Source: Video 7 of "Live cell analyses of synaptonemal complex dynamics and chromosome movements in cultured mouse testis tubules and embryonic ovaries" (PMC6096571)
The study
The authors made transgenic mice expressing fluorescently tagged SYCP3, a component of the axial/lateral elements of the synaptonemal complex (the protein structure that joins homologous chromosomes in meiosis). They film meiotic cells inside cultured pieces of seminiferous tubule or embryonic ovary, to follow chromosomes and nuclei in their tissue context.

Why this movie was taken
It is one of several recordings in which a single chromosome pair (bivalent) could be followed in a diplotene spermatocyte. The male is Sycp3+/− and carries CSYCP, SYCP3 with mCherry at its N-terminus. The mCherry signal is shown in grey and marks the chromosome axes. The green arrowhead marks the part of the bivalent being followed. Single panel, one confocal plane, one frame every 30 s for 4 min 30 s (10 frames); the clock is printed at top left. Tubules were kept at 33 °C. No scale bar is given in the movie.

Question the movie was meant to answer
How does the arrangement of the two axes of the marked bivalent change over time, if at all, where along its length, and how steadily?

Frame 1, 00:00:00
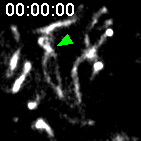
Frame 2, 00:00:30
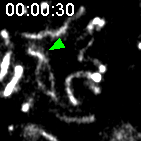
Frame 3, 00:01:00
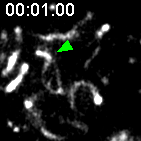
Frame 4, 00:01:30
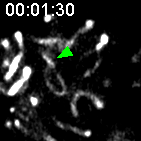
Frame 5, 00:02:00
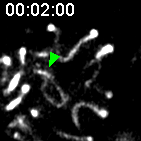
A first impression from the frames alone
The loop of separated axes shortens and rounds, then lengthens again, so its net opening depends on the reference time. Frames: at 0:00-0:30 the two axes enclose a long narrow gap with a short joined tail past their convergence. By 1:00-2:00 the loop is shorter and rounder, and by 1:30 the tail is replaced by a smooth U-turn. At 4:00-4:30 it is long again, by eye about as long as at 0:00. The notes' 'about a quarter longer' used 1:00 as reference, so it does not show a steady net gain. Inference: the axes may be bowing or contracting reversibly, the fork may be shifting back and forth, or the bivalent may tilt and foreshorten. Shortening together with widening is hard to explain by tilt about one axis alone.

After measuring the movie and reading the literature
Chromosome-pair loop appears to shorten, then lengthens
In one filmed chromosome pair of a mouse sperm precursor, the open loop between the partners looks shorter and rounder for about two minutes and then clearly lengthens; the authors had already plotted this length curve, and a single optical plane cannot tell real re-joining from bending or tilting.

During diplotene the two homologous axes of a mouse bivalent come apart, and Video 7 follows one such loop. The decisive test, the 3D length of each axis, cannot be run: only single planes were published. What follows concerns one bivalent in ten frames.

The first reader saw the loop shorten and round, then lengthen. Tracing by hand-picked ends gives a chord of 36 px at 0:00, 28 px at 1:30 and 40-43 px at 4:00-4:30. The net change indeed depends on the reference: 11% from 0:00, 43% from 1:30. The two halves of this story are not equally firm. With wide uncertainty in the ends, the later lengthening stands (z 3.0 for the chord, 4.9 for the perimeter), but the early shortening does not reach significance (z about -1.7). An automatic measure of the gap supports rounding but not the recovery in length. The loop does not return to its first shape; it ends longer and wider.

Why does it change? I favour a bending, tilting bivalent seen in one plane, at about 55%. The right axis seems to lose about 30% of its length while the left hardly changes, which does not look like zipping at a shared fork. Video 8 shows a second depth of this nucleus, and there, by eye, a joined arm meets the loop's far end and swings sideways, as if the tail left the plane rather than opened. But when tested, that arm is brighter than random positions in only a few of ten frames, and the controls on synapsed chromosomes were inconclusive. The chord follows the similarity of the two planes (rho 0.79), while width and left axis do not. Real resynapsis and desynapsis, or misplaced ends, remain possible. A comparable reversible rounding occurs in one other movie, Video 6; three others were not measurable or not measured.

The paper already holds the main fact. The Fig. 7f curve for this bivalent dips to about -0.4 um at 2:00, peaks at about +1.0 um and ends near +0.3 um. Methods give this as desynapsed length in one XY plane. The text names resynapsis only for bivalents b and e, although curve c falls too. Rounding and depth are not discussed. The nearest other work finds slower telomeres in diplotene and actin-dependent nuclear shape oscillation in pachytene, but measures no loops.

The finding is therefore partly real, mostly already plotted, and useful as a caution: lengths from a single plane of a moving bivalent are weak evidence for zipping back and forth. A z-stack would decide.

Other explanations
1. Real resynapsis then desynapsis at the marked fork, as the authors measure it (about 20%). For: published curve c falls, rises and falls; my chord follows loosely (r 0.67, rho 0.78). Against: unequal axes; single plane; in Video 8 another bright bivalent overlaps the fork from about 2:00. Not excluded.
2. Misplaced fork or vertex (about 20%). For: fork ambiguous in frames 6-8, axis gaps in 8-9, shortening not significant with wide jitter, automatic measure disagrees on length. Against: lengthening frame 4 to 9 survives the same jitter.
3. Reversible contraction of the axes themselves (about 5%). Against: left axis does not share it; out-of-plane path unmeasured.
4. Repeated frames: rejected. Bleaching or saturation: display is clipped and the field mean falls from 29 to 17 by the end, so faint axes may be lost, but this does not lengthen a loop.

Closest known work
Nearest: PMC6096571 (opened; source). Same bivalent, same down-up-down length curve; differs in reading it as desynapsis length and not describing shape or depth. What is left beyond it: the rounding, the possibly unequal axes, and the caution about projection.
PMC4263375 (opened in passages): live mouse spermatocytes with GFP-SCP3; telomere speed falls from 0.13 um/s in pachytene to 0.083 um/s in diplotene, rotary movement almost ceases in diplotene, and nuclear shape oscillates depending on actin in pachytene. Compatible with motion bending a bivalent, but reduced diplotene movement partly speaks against it; no loop measured.
7 searches gave no other film of diplotene loops; those hits were read as titles and abstract openings only.

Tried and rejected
Automatic hole segmentation as main length measure (axes gapped; hole not closed in frames 8-9). Two-depth union as a 3D length (z-spacing unknown, overlapping bivalents, registration correlation down to 0.45). Arm-brightness test as proof of a persistent arm: fails against random positions in most frames. Video 7 ring directions in frames 6, 7, 9 and 10 point at the loop's own axis and were not used; the Video 8 direction at frame 10 (270 degrees) breaks the simple swing. Rod and U-chromosome controls: inconclusive. Point-by-point match to curve c: the published jump from 2:00 to 2:30 is absent from my trace.

